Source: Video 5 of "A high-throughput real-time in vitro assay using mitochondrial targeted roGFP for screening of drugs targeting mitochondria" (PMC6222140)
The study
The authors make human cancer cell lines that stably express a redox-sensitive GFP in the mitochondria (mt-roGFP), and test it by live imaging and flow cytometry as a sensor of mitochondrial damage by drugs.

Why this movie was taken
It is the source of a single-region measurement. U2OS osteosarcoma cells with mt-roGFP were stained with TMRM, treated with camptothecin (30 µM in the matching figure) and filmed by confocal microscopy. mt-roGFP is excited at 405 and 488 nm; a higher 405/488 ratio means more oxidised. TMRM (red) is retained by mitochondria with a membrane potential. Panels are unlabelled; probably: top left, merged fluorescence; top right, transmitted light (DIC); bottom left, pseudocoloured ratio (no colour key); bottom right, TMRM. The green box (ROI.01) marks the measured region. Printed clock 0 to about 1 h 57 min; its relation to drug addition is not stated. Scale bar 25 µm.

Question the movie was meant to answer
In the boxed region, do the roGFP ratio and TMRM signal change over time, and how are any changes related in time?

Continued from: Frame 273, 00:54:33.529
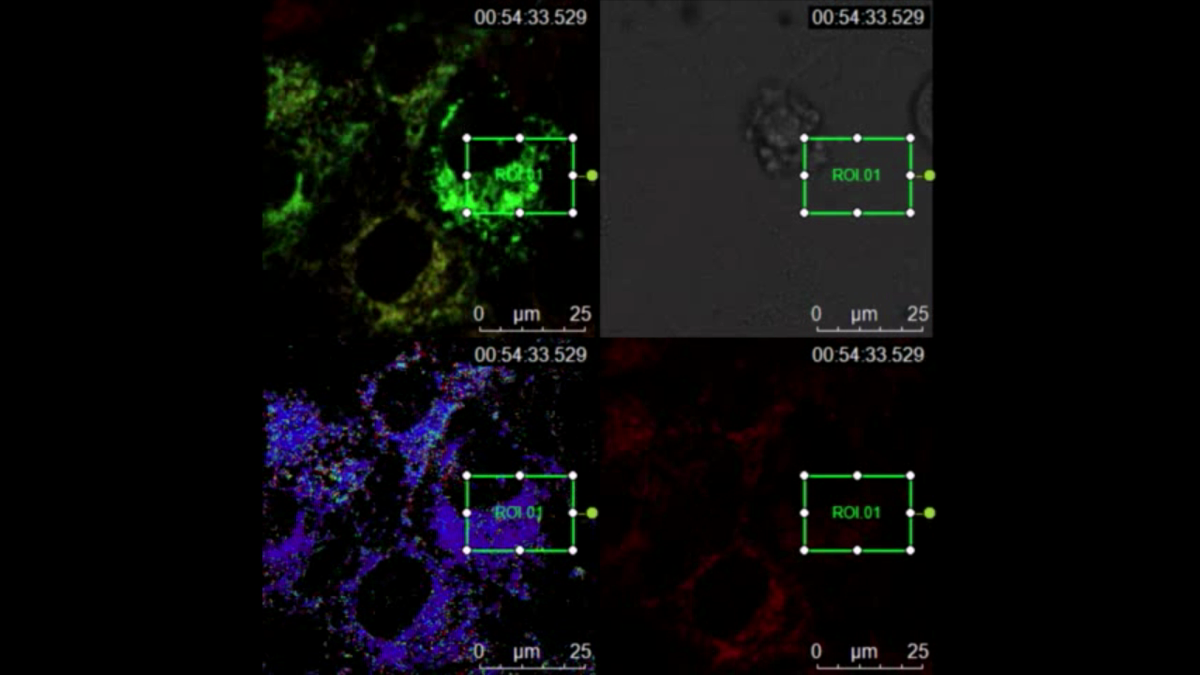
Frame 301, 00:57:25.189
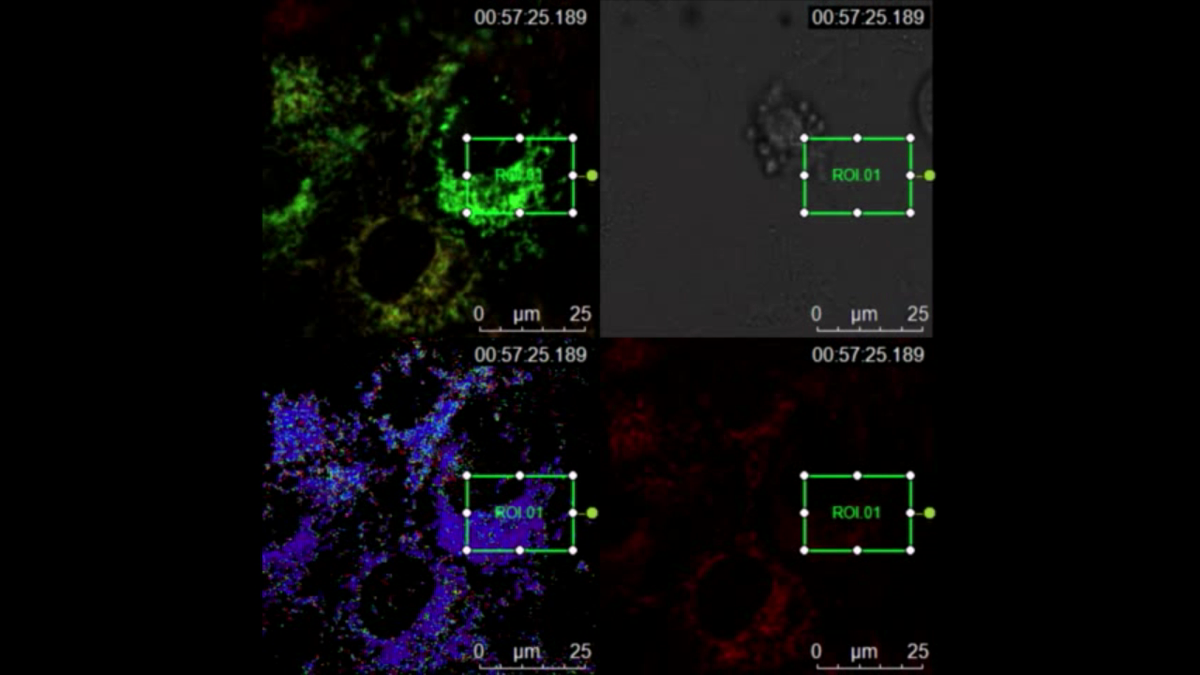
The boxed cell still holds its matrix redox state: the roGFP ratio stays uniform across the crescent, with only isolated specks. The rounded dots below the crescent do not persist. As mitochondria sharpen in several cells, that region resolves into fine, short threads, so the dots at 54.5 minutes were mostly a focus effect rather than lasting fission or swelling. The strand on one flank breaks into pieces again while the opposite arm becomes clearer, which fits moving mitochondria or a shifted section. TMRM there remains at its starting level, so nearly an hour brings no measurable loss of potential.

TMRM looks more granular in the cells above and below as focus sharpens, but its level and the ratio of the cell below hold, so both cells probably stay polarised. The cell above shows a slightly displaced average ratio; with its dim sensor and steady TMRM this is weak evidence for mild oxidation. The small patch beside the cell to the left has a less scattered ratio, further weakening the case for local oxidation there.

The rounded body pushes its knobs outward as separate beads around a smaller core, consistent with continued blebbing.

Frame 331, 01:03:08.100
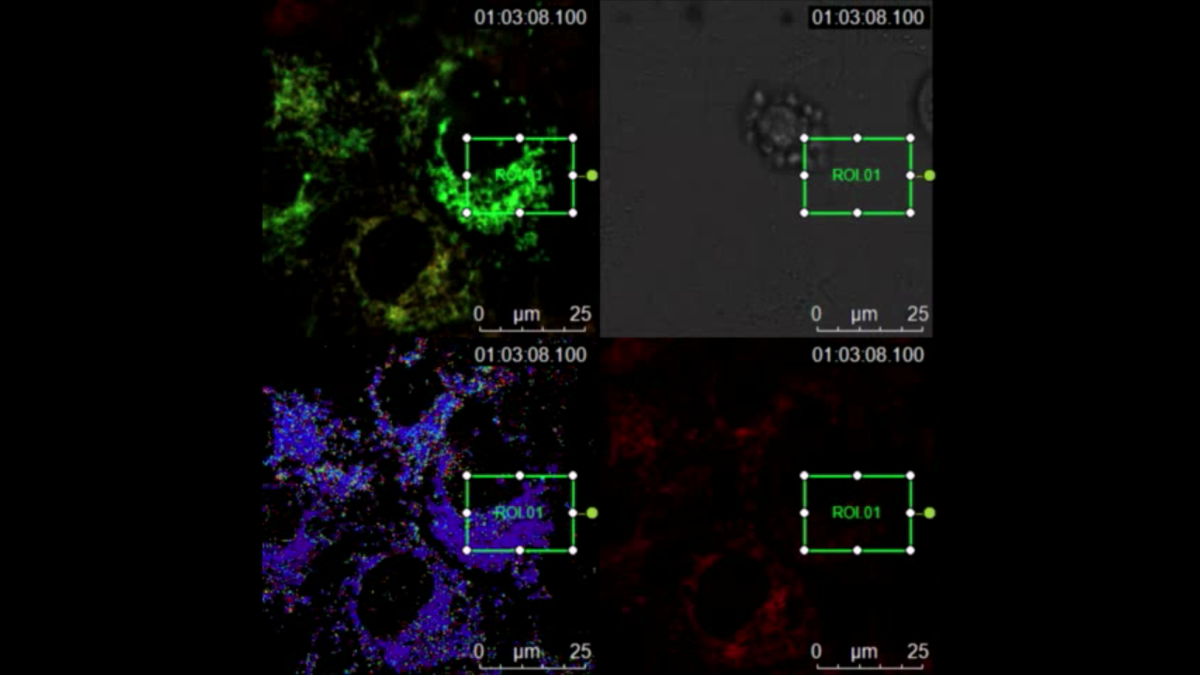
The boxed cell's mitochondria begin to lose their membrane potential. Their weak TMRM was still at its full starting level at 60 minutes, but by 63 it has fallen by about 40%, both inside the box and in the part of the crescent outside it. roGFP brightness barely changes and the cell below keeps its TMRM, so focus, bleed-through from the sensor or general bleaching cannot explain the fall. In other cells undergoing apoptosis, depolarisation coincides with cytochrome c release through the outer mitochondrial membrane (PMC5520905); that is a possible cause, but nothing here reports it.

The roGFP ratio, by contrast, stays uniform across the mitochondrial cup at its starting value, so potential is falling before any matrix oxidation is visible. The flank arm that had broken into pieces is again a continuous strand, supporting reversible movement or a shifted optical section over lasting fragmentation, and the cell has not yet contracted.

In the cell above, a thin mitochondrial rim again surrounds most of the nucleus; TMRM persists just beneath the nucleus and its overall level holds. The rounded body now carries beads around most of its core, consistent with continuing bleb remodelling.

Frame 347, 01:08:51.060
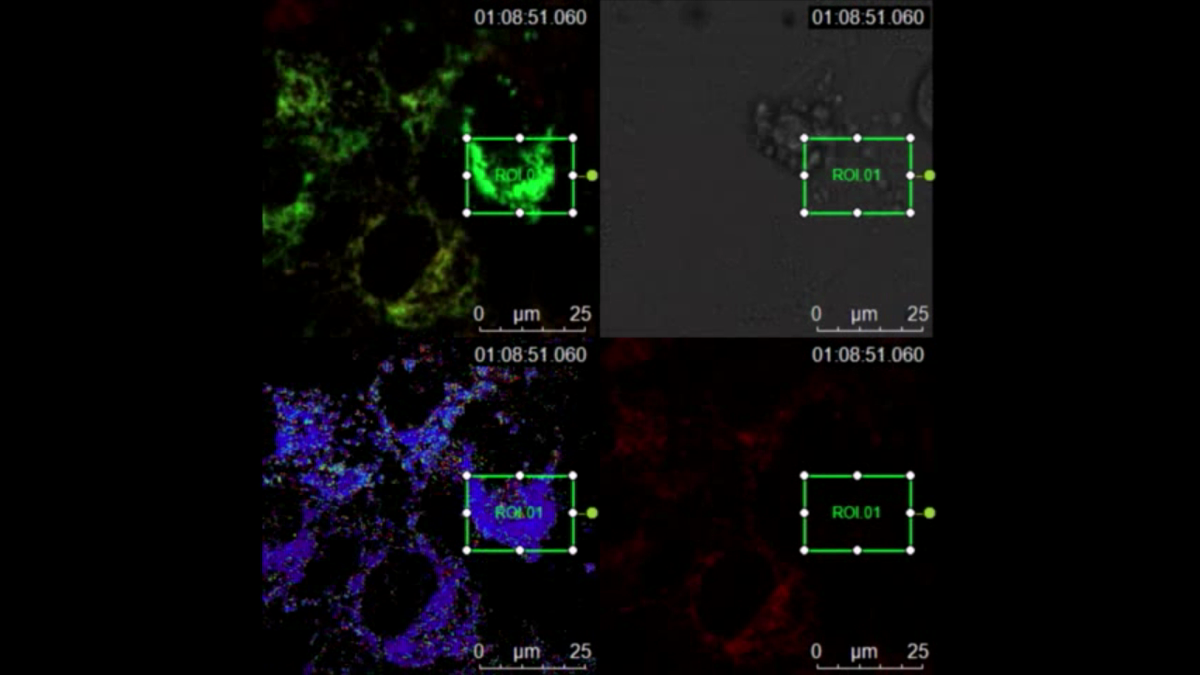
The boxed cell loses the rest of its mitochondrial potential and then abruptly contracts, probably entering the execution phase of apoptosis. At 66 minutes its TMRM is down to about 30% of the starting level, although its mitochondria still spread beneath the nucleus and the ratio is unchanged; a few small bodies already dot the box in transmitted light. By 69 minutes TMRM is near background while the mitochondria are packed into a smaller, brighter cup and the threads below are gone. Denser packing should have concentrated any retained dye, so this is real loss. Small blebs now spread over the cell. In other apoptotic cells, caspase cleavage of ROCK1 is needed for such forceful contraction and blebbing (PMC8087448); detachment is an alternative.

The roGFP ratio shifts across the whole crescent at 69 minutes, toward the values of the cell above, the first coherent change here. Mitochondria of moderate sensor brightness shift as much as the brightest, so detector saturation is an unlikely cause and mild matrix oxidation is the better reading. Depolarisation therefore began one to two time points, about 3 to 6 minutes, before the first detectable oxidation. Nearby cells keep TMRM, so the collapse is cell-specific.

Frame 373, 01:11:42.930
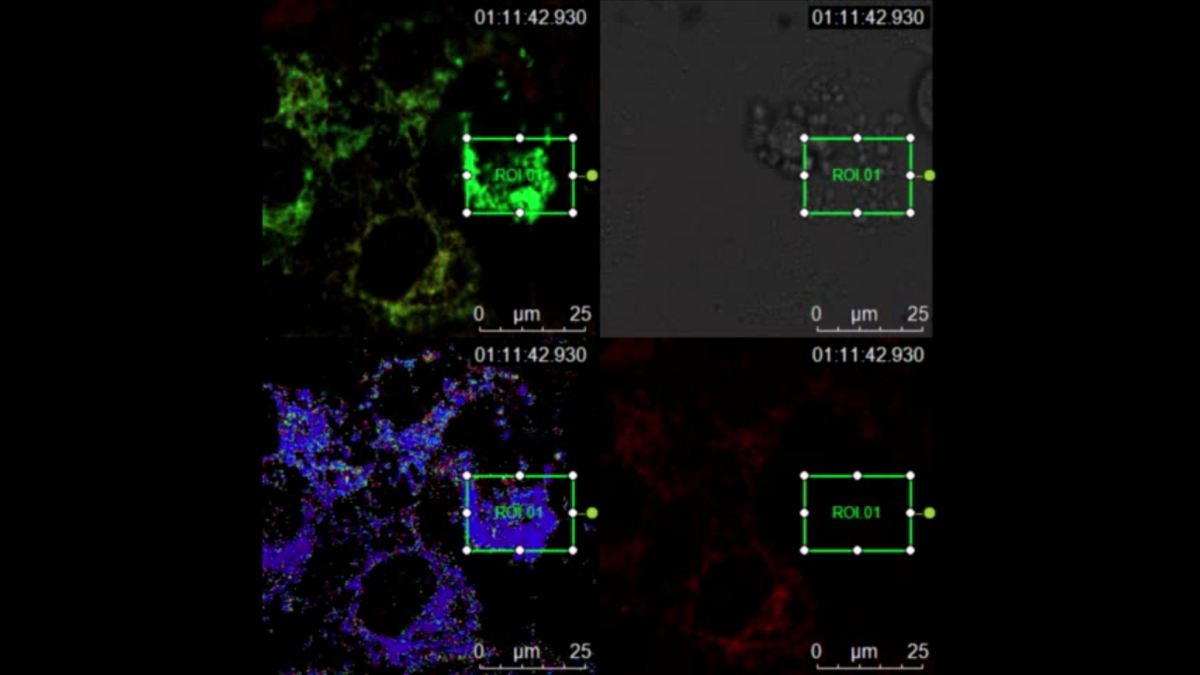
The boxed cell continues into its probable apoptotic execution phase, with blebbing now spread over much more of its surface. Small round bodies fill the box in transmitted light and form a denser cluster beyond it, over the dark nuclear region. The smooth mitochondrial cup breaks into coarse clumps with one especially dense mass, and sensor-bearing pieces appear on the far side of the nucleus. Cortical contraction probably pushes cytoplasm and organelles about, although mitochondrial fission may contribute.

The shifted roGFP ratio persists across the crescent at the same value as three minutes earlier, despite the changed packing. That makes modest matrix oxidation more credible than a packing artefact. TMRM stays near background in the box although the sensor is brighter and denser than before, so these mitochondria are depolarised and already mildly oxidised.

The cell below keeps TMRM in its nuclear-flank mass while its ring thins and a fine mitochondrial strand appears toward the cell above. This fits a still-polarised network that is moving or slightly out of section.

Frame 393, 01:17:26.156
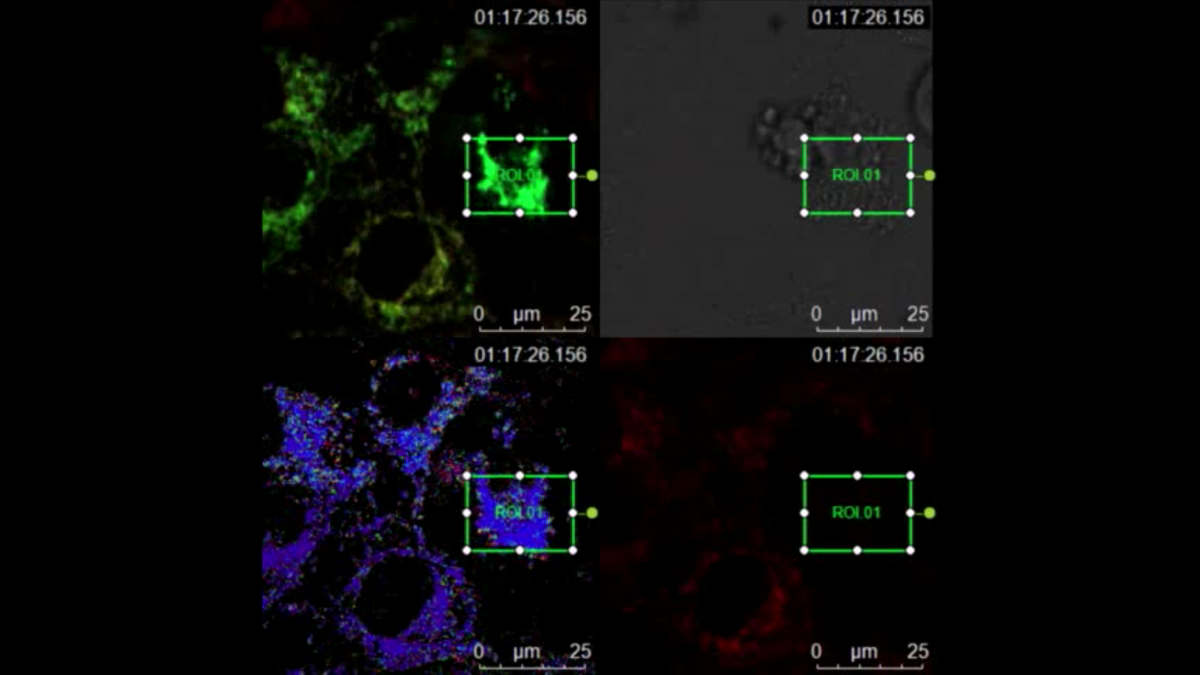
The boxed cell keeps shrinking in its probable apoptotic execution phase, drawing its mitochondria into a narrower, fused-looking mass with two short arms. Most of the inward pull comes after about 74.5 minutes, when the crescent's outer edge retreats from the side of the box. Continued cortical contraction, or loss of attachment, would do this. In transmitted light the separate round blebs give way to a finer, lower-contrast texture, so blebs may be retracting or leaving focus.

The roGFP ratio shift persists and deepens at both 74.5 and 77 minutes, most evenly in the dense core. The cell below keeps its earlier ratio, which argues against a field-wide drift, and moderately bright mitochondria shift along with the brightest, which argues against saturation; progressive matrix oxidation is the better reading. The mixed values at the edges are probably noise. TMRM stays near background there, so oxidation is deepening in mitochondria that have already lost their potential.

The cell below retains TMRM in its nuclear-flank mass, though slightly blurred, so it probably remains polarised.

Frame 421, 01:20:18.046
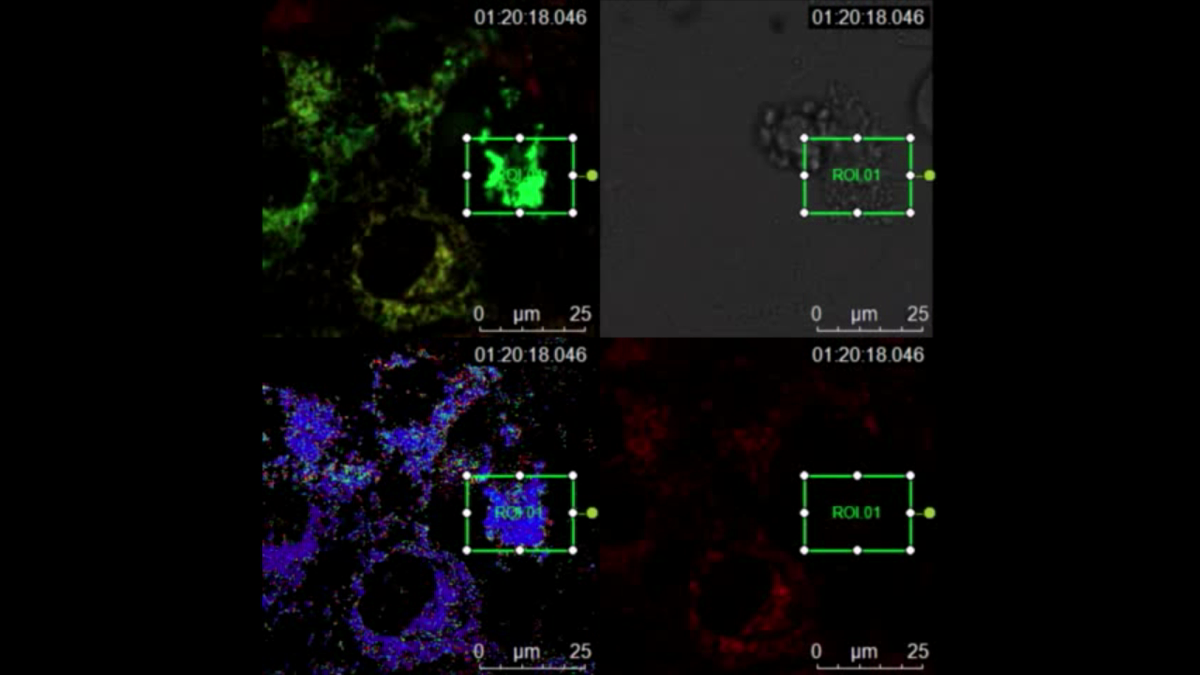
The boxed cell contracts further in its probable apoptotic execution phase, pulling its mitochondria into a smaller mass that has withdrawn from the flank nearest the rounded body. One side arm shortens, while detached sensor-bearing pieces become clearer above the box. Cortical contraction could leave these behind or carry them into blebs, though a shifted optical section could also reveal them. Transmitted light shows fine granules over a narrower area, without large round blebs.

The roGFP ratio shift persists but barely advances over this step. The cell below still keeps its earlier ratio, which supports cell-specific matrix oxidation. TMRM stays near background in the box, so there is no recovery of potential.

TMRM is slightly clearer in the cell below and its left-hand neighbour, so they probably remain polarised. The patch beside that neighbour again shows mixed ratios where its sensor is dim, most likely noise.

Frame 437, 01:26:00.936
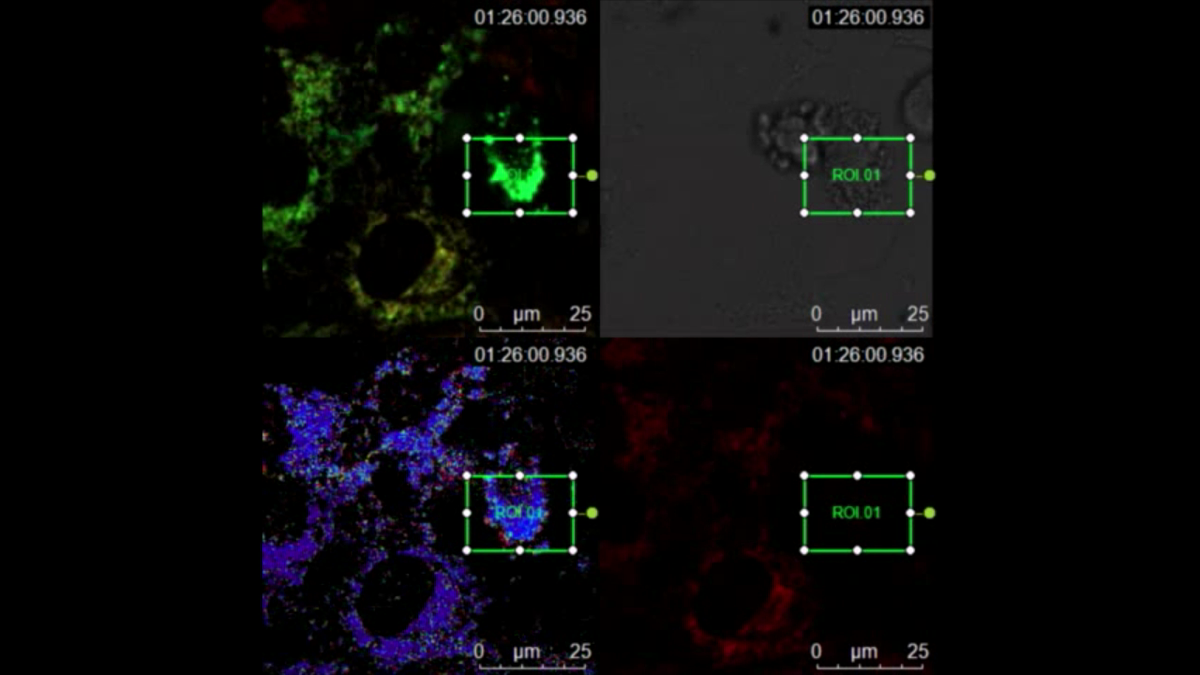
The boxed cell's mitochondrial matrix probably becomes more oxidised as execution proceeds. By 83 minutes the roGFP ratio takes its largest step yet from its starting value, and by 86 minutes much of the packed mass, most clearly one side of its base, has passed the value of the cell above, while the cell below barely changes, so field-wide drift is unlikely. Failing NADPH supply or greater peroxide production could overwhelm the glutathione pool. Mitochondria of moderate brightness shift as well as the brightest, so saturation may distort the size of the change but does not create it.

The mitochondria draw in from a broad block to a V by 83 minutes and then a smaller, rounder cup, and fewer sensor-bearing pieces remain above it. Continued contraction fits, with rolling of a loosened cell as an alternative. In transmitted light, coarser granules reach above the box beside the rounded body, consistent with renewed surface blebbing.

TMRM persists in the cell below but stays near background in the boxed cell, so oxidation continues to deepen well after the potential was lost.

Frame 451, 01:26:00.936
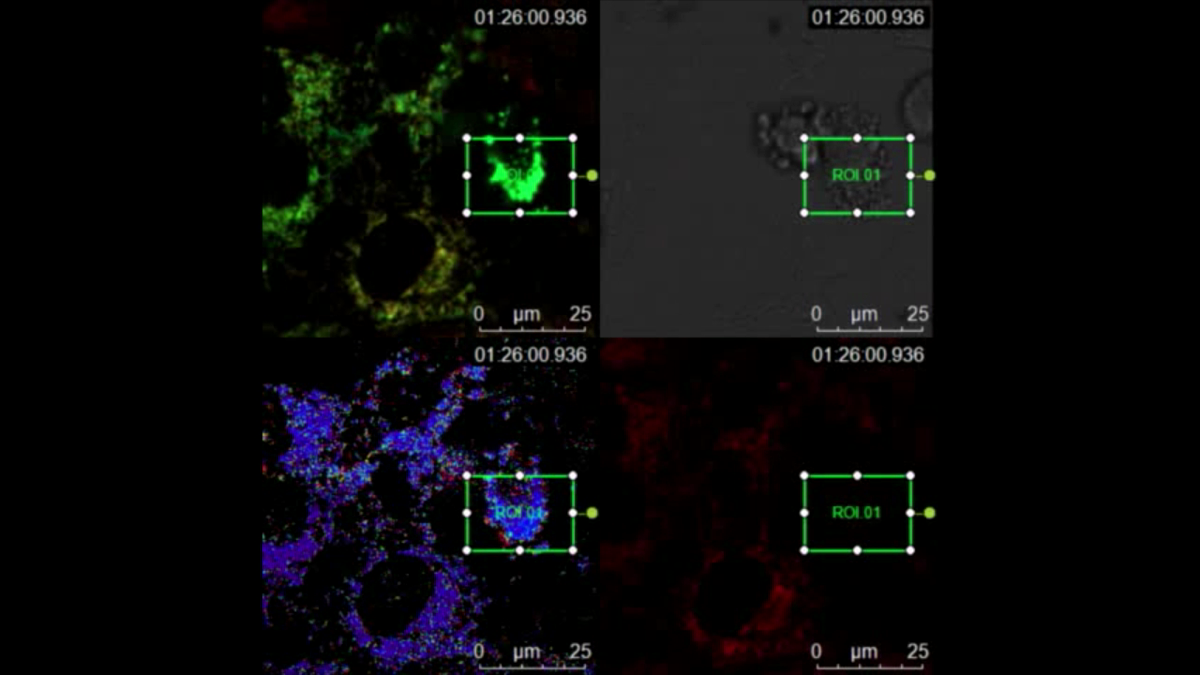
The boxed cell shows no new biological change here, because the printed clock stays at 86 minutes and the same time point remains on display. Its mitochondria keep the same compact cup, the probable surface blebs keep their positions, and TMRM remains near background there. Nothing can therefore be added about the pace of contraction or oxidation.

TMRM looks slightly blockier in the cell below, but its level is unchanged, and with no time elapsed this is video compression rather than depolarisation. That gives a useful caution: small changes in TMRM texture need not reflect mitochondrial physiology. The boxed cell's roGFP ratio, by contrast, stays displaced from its starting value throughout the packed mitochondria, so the probable matrix oxidation is not a product of this flicker.

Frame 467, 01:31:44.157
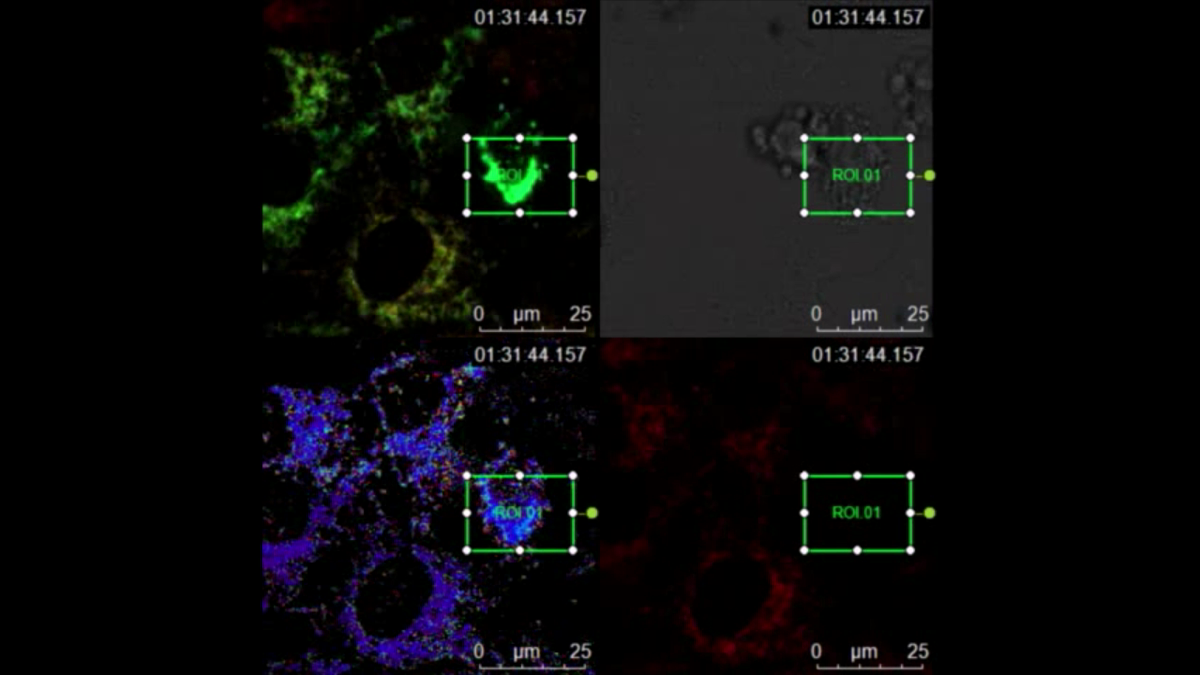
The boxed cell stops shrinking for now and keeps its probable matrix oxidation. By 89 minutes its mitochondria reopen from a compact cup into a deeper crescent with one arm rising along the flank nearest the rounded body, and by about 92 minutes the crescent is a thinner V. Rolling of a loosely attached cell, or blebs pushing organelles around, could do this. The roGFP ratio edges only slightly further over these two steps, slower than before 86 minutes. Its persistence as the packing changes argues against a packing artefact. TMRM stays at background there, so the potential has not recovered.

A second cell, at the field edge beyond the box, now blebs: its smooth rounded outline becomes knobbly at 89 minutes and a cluster of separate round bodies by 92, probably another apoptotic execution. It had already been rounded for about an hour, so rounding and blebbing are well separated there, whereas the boxed cell went from spread to blebbing within minutes. The cell below retains TMRM and its earlier ratio, so death remains asynchronous across the population.

